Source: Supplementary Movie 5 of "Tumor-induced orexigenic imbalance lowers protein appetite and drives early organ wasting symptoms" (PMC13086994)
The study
The authors use adult Drosophila with Yki-driven gut tumors to ask how factors released by the tumor affect feeding and the brain neurons that make the feeding-related neuropeptide NPF. Two of these factors are ImpL2, an insulin antagonist, and upd3, an inflammatory cytokine.

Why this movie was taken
It is one of a set of ex vivo tests in which hemolymph (fly blood) from different donors is added to a dissected male brain. Here the donors are tumor-free males overexpressing ImpL2 in muscle for 4 days (mef2TS>ImpL2). The view is one dorsal median NPF-P1 neuron expressing the calcium sensor GCaMP7b (NPF>GCAMP7b), color-coded for fluorescence intensity; GCaMP is brighter when calcium rises. Each frame is a maximum projection of 5 planes 2 µm apart, about 5 s per frame. Hemolymph is added after more than 10 frames; the exact frame is not marked. No scale bar or clock is visible in the frames supplied.

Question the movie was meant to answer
Does the neuron's calcium signal change after this hemolymph is added, and if so, how and when?

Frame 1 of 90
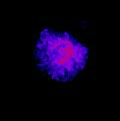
The rounded profile is probably the cell body of one dorsal median NPF-P1 neuron, a peptidergic cell in a dissected male brain. It makes NPF, the fly relative of mammalian NPY, which in other work promotes feeding and food seeking. In neurons like this, depolarization opens voltage-gated calcium channels, and internal stores can add more calcium. Cytosolic calcium then helps drive release of peptide-filled vesicles, while pumps and exchangers restore the resting level. GCaMP7b reports that calcium, but not NPF release itself.

The experiment asks whether hemolymph from tumor-free flies overexpressing ImpL2 in muscle alters this activity. ImpL2 binds insulin-like peptides and limits their access to the insulin receptor, so the donor blood may act by lowering insulin signaling in the neuron, or indirectly through other brain cells or other changes in the donor's blood.

No hemolymph has been added yet, so the neuron is at its pre-treatment baseline. GCaMP7b signal is apparently toward the low end of the scale across most of the soma, with a moderately stronger central patch. That patch could simply reflect a thicker cell center or more sensor there, rather than locally higher calcium. One frame cannot show whether the cell is silent or firing slowly; later frames must be judged against this level.

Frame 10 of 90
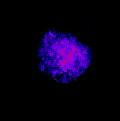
The neuron shows no calcium burst over these roughly 45 seconds before hemolymph is added, but its GCaMP7b signal is already sinking slightly. Signal averaged over the soma ends about 7% below the mean of the first nine frames. The brighter center persists while its strongest spots rearrange, and no rise spreads through the cell.

A loss this gradual could be mild bleaching of the sensor, settling of the dissected brain, or a small fall in resting calcium. It cannot come from the donor blood. The whole soma also sits slightly displaced at frame 10, so movement or preparation for the addition may contribute to the last step down.

Absence of large swings does not prove the cell is silent: at about 5 s per frame, brief spike-linked transients could be missed, and slow, regular firing could look like a flat baseline. The lasting central bias fits a thicker cell center better than a local calcium burst. Later changes must be judged against this slow downward drift.

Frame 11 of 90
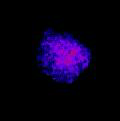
The neuron shows no new calcium change over these 5 seconds. GCaMP7b averaged over the soma stays about 7% below its starting level, higher in the center than at the margin, and the small shifts in its strongest spots are no larger than the earlier flicker. The soma also remains in the slightly displaced position it took at frame 10.

From this frame on, hemolymph could already be in the bath, because it was added at an unmarked point after more than 10 frames. The unchanged signal cannot separate a neuron not yet exposed from one that has not yet responded. Even after addition, factors in the hemolymph would need to mix and diffuse into the brain, and an effect through reduced insulin signaling would probably take longer than direct opening of an ion channel.

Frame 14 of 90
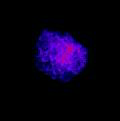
The neuron's GCaMP7b signal keeps sinking over these roughly 15 seconds, from about 7% to 11–12% below its starting level, with no sign of excitation. The loss is spread across center and margin, which fits a change affecting the whole cell better than a local event. Its brightest spots still rearrange without growing or spreading.

The soma returns at frame 14 to the position it held before frame 10. The signal does not return with it, so that displacement alone does not account for the dimming. The movement might accompany fluid being added, but drift does the same, so it cannot date the addition.

If hemolymph is already present, an abrupt excitation such as a large potassium load would cause did not occur. A modest fall in calcium, as from reduced firing, is possible. Continued bleaching, a change of focus or an optical effect of the added fluid could look the same. A direct consequence of insulin loss would be surprisingly fast.

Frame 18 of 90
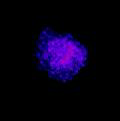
The neuron dims across the whole soma over these roughly 20 seconds. Its mean GCaMP7b signal drops from about 11% to about 20% below the starting level, faster than the slow drift before hemolymph could be present. Center and margin fall together while the cell keeps its outline and brighter core.

A fall shared by the whole soma is what lower cytosolic calcium would produce, through less calcium entry as firing slows or through faster clearance. It need not be ImpL2: neurons given blood from tumor-free control donors dim over the same period in the companion Supplementary Movies 1 and 3. Something common to the addition is therefore likely, such as a change in ions, dilution of the bath, a focus shift or the optics of added fluid.

Nothing suggests excitation so far. Without a calcium-independent marker, the share of this drop that reflects calcium cannot be told.

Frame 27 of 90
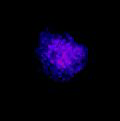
The neuron continues to dim over these roughly 45 seconds, reaching about 70% of its starting GCaMP7b signal by frame 27. Most of the loss comes before frame 22, and the decline then slows. It affects every part of the soma, with a proportionally larger loss at the thin margin. The shifting, clumped bright spots do not grow into a rise and are probably noise in a dim signal.

If the signal follows calcium, the cell is settling to a lower balance of entry and clearance, as it would if firing had slowed. Bleaching could add to the loss, but its slowing fits better with an adjustment that is running to completion. The greater loss at the edge leaves focus drift open, although faint signal near the bottom of the display would also vanish first.

The soma is not flat and shows no excitation. Because control blood also causes an early fall in companion movies, this phase is not yet evidence of ImpL2 action.

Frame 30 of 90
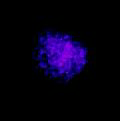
The neuron holds its lowered GCaMP7b level over these roughly 15 seconds, at about 70% of the starting signal. The clumped spots seen at frame 27 have dispersed rather than grown, which supports reading them as noise in a dim signal and not as local calcium release. The small gaps at the margin come and go in the same way.

After the fall over the preceding minutes, calcium entry and clearance now look roughly matched, but at a lower level than before if the signal is reporting calcium. About 145 seconds in, hemolymph may have been present for up to 95 seconds. There is no rapid excitation. Slower or reduced firing is compatible with the lower level, as are sensor bleaching and a shift in focus.

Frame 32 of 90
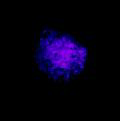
The neuron stays at its lowered calcium-sensor level over these roughly 10 seconds, near 68–70% of the starting signal. GCaMP7b in the center looks slightly broader in the latest frame, but the soma average edges down and part of the margin weakens, so the cell is not gaining signal overall. The strongest spots have again moved instead of building on one another.

A real rise in firing should lift calcium through most of this small cell body, because calcium entering the cytosol spreads quickly. A mixed change like this is more likely noise. At about 155 seconds, the earlier decline has almost leveled off, which would fit calcium entry and clearance meeting at a lower balance. The broader center would count as recovery only if the whole soma followed.

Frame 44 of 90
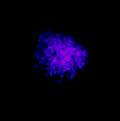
The neuron reaches its lowest GCaMP7b level during these 60 seconds, about 64% of the starting signal at frames 38 to 42, or roughly 185 to 205 seconds. By frame 44 it is slightly higher, near 69%, too small and recent a gain to be sure of. The whole soma shares the low level, and its brighter center and outline persist. The broader center seen at frame 32 did not build up.

The slow approach to a minimum could be calcium entry falling and then leveling off as the neuron fires less. It is not specific to ImpL2 on its own, since control blood also produces a fall in companion movies, although in those the lowest point comes earlier, near frame 20. The longer decline here could reflect the donor's ImpL2, a later addition, slower penetration or ordinary differences between cells. Gradual focus loss remains possible.

Up to 165 seconds of possible exposure has brought no excitation above the starting level.

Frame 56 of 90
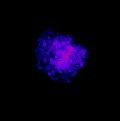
The neuron begins to recover over these roughly 60 seconds. Its mean GCaMP7b signal wavers near 65–69% of the starting level until about frame 49, then rises to about 73% by frame 56. The gain is clearest in the center, where a more continuous bright patch forms from about frame 50, and is smaller and patchy at the margin.

If the signal follows calcium, entry is starting to exceed clearance again, for example because firing is picking up. Bleaching cannot explain a rise under continued imaging. A slow return of focus could, and the weaker gain at the edge keeps that reading open, although faint edges are also the hardest place to see a small increase.

At about 275 seconds, hemolymph could have been present for up to 225 seconds. The neuron is still well below its starting signal, so this is recovery from a dip and not excitation above baseline.

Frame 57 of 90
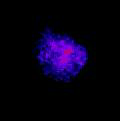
The neuron brightens across most of its soma in this single 5-second step, continuing its recovery. Mean GCaMP7b signal rises from about 73% to 79% of the starting level, a larger change than the usual frame-to-frame flicker. Most parts of the soma gain, including the side that had looked weak. The central patch breaks into two spots, and the stronger one is about as bright as the brightest part of the early baseline.

An increase shared by most of a small soma is what a rise in cytosolic calcium would produce, perhaps from a short increase in firing. A sudden small improvement in focus could do the same. One frame cannot decide, and the soma average is still about a fifth below its starting level, so the neuron has not been excited above its original state.

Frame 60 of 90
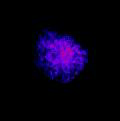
The neuron keeps recovering over these roughly 15 seconds, its mean GCaMP7b signal moving from about 79% to 82% of the starting level. The step seen at frame 57 is therefore held instead of reversing, which makes single-frame noise an unlikely cause. The two central spots fade into a softer patch at frame 58, then stronger signal returns at other points in the center at frames 59 and 60. These local shifts are smaller in meaning than the gain across the soma.

A gradual rise of calcium, from slightly faster firing or slower clearance, would produce this. A slow return of focus is an alternative. At about 295 seconds, hemolymph could have been present for up to 245 seconds. The cell remains below its original signal, so the change is a return toward baseline so far.

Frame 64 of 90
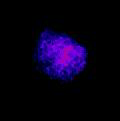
The neuron's recovery continues slowly over these roughly 20 seconds, its mean GCaMP7b signal rising from about 82% to 84–85% of the starting level. The center forms two strong spots at frame 61, softens at frame 62, then gathers into a more continuous patch by frame 64. The margin is still patchy, but much of it has brightened since its lowest level.

Calcium entry would have to exceed clearance only slightly to give so slow a climb, as with a gradual return of firing. Random noise cannot explain a trend that has lasted more than a minute, and bleaching would act in the opposite direction. A slow shift of the thick center back into the imaged planes could still contribute.

At about 315 seconds, with hemolymph possibly present for up to 265 seconds, the soma has not exceeded its original signal.

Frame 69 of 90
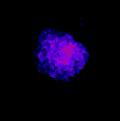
The neuron recovers further over these roughly 25 seconds, its mean GCaMP7b signal climbing from about 84% to 93% of the starting level. Much of the gain arrives as a step at frame 66 that then holds. Center and margin both rise. The strong central signal is a small spot at frame 65, lengthens at frame 66, splits at frame 67 and is broader and softer at frames 68 and 69.

The patch keeps returning to the same region of the soma, which fits a fixed feature such as deeper cytoplasm or more sensor there. The shared gain around it is the more useful sign: cytosolic calcium may be returning toward its original balance. Improved focus could also raise the whole profile, because the cell's shape and internal pattern stay nearly the same.

At about 340 seconds, hemolymph could have been present for up to 290 seconds. The signal has nearly regained, but not passed, its starting level.

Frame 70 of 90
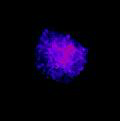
The neuron shows no clear change in calcium over these 5 seconds, and its mean GCaMP7b signal stays at about 92–93% of the starting level. The central patch remains in the same place and about as strong. Part of one flank dims while the remainder of the soma barely changes, and the straight, sharp steps in the signal are compression edges, not calcium boundaries inside the cell.

A local loss with a steady center is more likely noise than a change in firing. The recovery of the past two minutes is pausing or has slowed. At about 345 seconds, with ImpL2 donor hemolymph possibly present for up to 295 seconds, the cell has regained most of its original signal without exceeding it, and there is no sign of strong excitation.

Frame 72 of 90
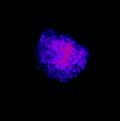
The neuron holds and slightly extends its recovery over these roughly 10 seconds, its mean GCaMP7b signal going from about 92% to 95% of the starting level. An elongated patch persists in the same part of the center, now as bright as in the early baseline. The flanks partly fill in by frame 72, including the one that dimmed at frame 70.

If the sensor is following calcium, entry and clearance have come back close to their original balance. A last small gain of this size is near the flicker, so its meaning rests on the longer climb before it. Return of focus is still an alternative. At about 355 seconds, with ImpL2 donor hemolymph possibly present for up to 305 seconds, the neuron has returned toward baseline without an overshoot.

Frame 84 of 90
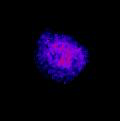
The neuron stops recovering and settles on a plateau over these roughly 60 seconds. Its mean GCaMP7b signal peaks near 96% of the starting level at frame 74, about 365 seconds, then stays around 91–93% through frame 84. The stronger patch remains in the same part of the soma, its peak moving along the patch and breaking into several spots by frame 84. The center is back at its early level, while the margin stays somewhat dimmer than at the start.

A plateau after a dip and climb suggests that calcium entry and clearance have rebalanced near their original level. It does not suggest continuing excitation. The incomplete return at the margin could be bleaching, a slight difference in focus, or a small remaining fall in calcium.

At about 415 seconds, with ImpL2 donor hemolymph possibly present for up to 365 seconds, the response is a slow dip and near-complete recovery, with no rise above baseline.

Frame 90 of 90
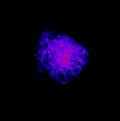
The neuron ends the recording on a plateau that sags slightly, at about 88–90% of its starting GCaMP7b signal over these last 30 seconds. The spots into which the central patch had broken merge, split and merge again in the same part of the cell. Small peaks at frames 87, 89 and 90 do not build on one another, and the margin stays somewhat weaker than at the start.

The slight late loss could be bleaching or a small fall in calcium. By about 445 seconds, with ImpL2 donor hemolymph possibly present for up to 395 seconds, this cell has dipped and largely recovered without being excited above its original level. Lower firing followed by its return is one explanation; focus movement is another, and a calcium-independent marker would help separate them.

One soma cannot establish what ImpL2 does to NPF neurons. Changes in NPF production, or insulin-dependent effects over hours, could go unseen here.

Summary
The dorsal median NPF-P1 neuron makes a feeding-related neuropeptide. Its firing opens voltage-gated calcium channels, and calcium helps trigger peptide release until pumps and exchangers clear it. GCaMP7b reports that calcium balance, not NPF release. ImpL2 in the donor hemolymph could act by reducing insulin signaling, directly or through other cells.

The soma's GCaMP7b signal falls, bottoms out and largely recovers. It drifts down slightly before hemolymph, to about 93% of its starting level by frame 10 (45 s). It then falls faster, to about 80% at frame 18 (85 s) and 70% at frame 27 (130 s), and is lowest at about 64% at frames 38 to 42 (185 to 205 s). A slow recovery is clear from about frame 50 (245 s), with steps at frames 57 and 66, and peaks near 96% at frame 74 (365 s). The signal then eases to about 89% by the end (445 s). Center and margin take part in both phases, while the cell's shape and brighter center persist.

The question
Yes, the calcium signal changes, but as a slow dip and recovery and not as excitation above baseline. The steeper fall follows the earliest possible addition, its low point comes about 140 to 160 seconds after frame 10, and recovery takes nearly three minutes more. Exact latency cannot be given because the addition is unmarked.

The companion movies change what this means. Blood from matched control donors (Supplementary Movie 3) also dims its neuron, to about 61% by frame 20, but the signal then passes baseline near frame 44 and peaks at about 153%. The other control (Supplementary Movie 1) dips to about 78% and ends near 120%. The early dip is therefore not specific to ImpL2. What differs here is a later low point and a recovery that never exceeds baseline, which fits ImpL2 donor blood weakening the later rise that control blood evokes. One cell per condition, with cells differing in starting brightness and perhaps in addition time, cannot prove this.

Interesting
First, the dip occurs with every donor. It could be a real fall in firing caused by the added fluid, or a focus, bleaching or optical effect. The unchanged internal pattern and near-complete recovery argue against bleaching alone, but the larger proportional loss at the margin leaves focus and the display's dark cutoff open. My confidence in a whole-soma signal change is high, and in calcium as its cause moderate. A red calcium-independent marker and addition of plain saline at a marked time would test it.

Second, the missing overshoot may matter more than the dip. Blood from upd3-overexpressing donors (Supplementary Movie 4) drives a later rise to about 190%, whereas ImpL2 plus upd3 (Supplementary Movie 6) falls to about 60% without recovery, and tumor donor blood (Supplementary Movie 2) stays near half of baseline. ImpL2 might therefore remove a stimulating, insulin-dependent effect of normal blood, and upd3 might suppress the cell only when insulin signaling is low. This is a guess from single cells. Many brains per donor, insulin added back, and insulin receptor knockdown in NPF neurons would test it.

Third, the brightest signal keeps returning to one part of the soma through dip and recovery. Thick cytoplasm or more sensor there is likelier than a local calcium source. Single-plane imaging with nuclear and ER markers would test it. The soma may also under-report spikes made in a distant neurite, so imaging of neurites or voltage would help.

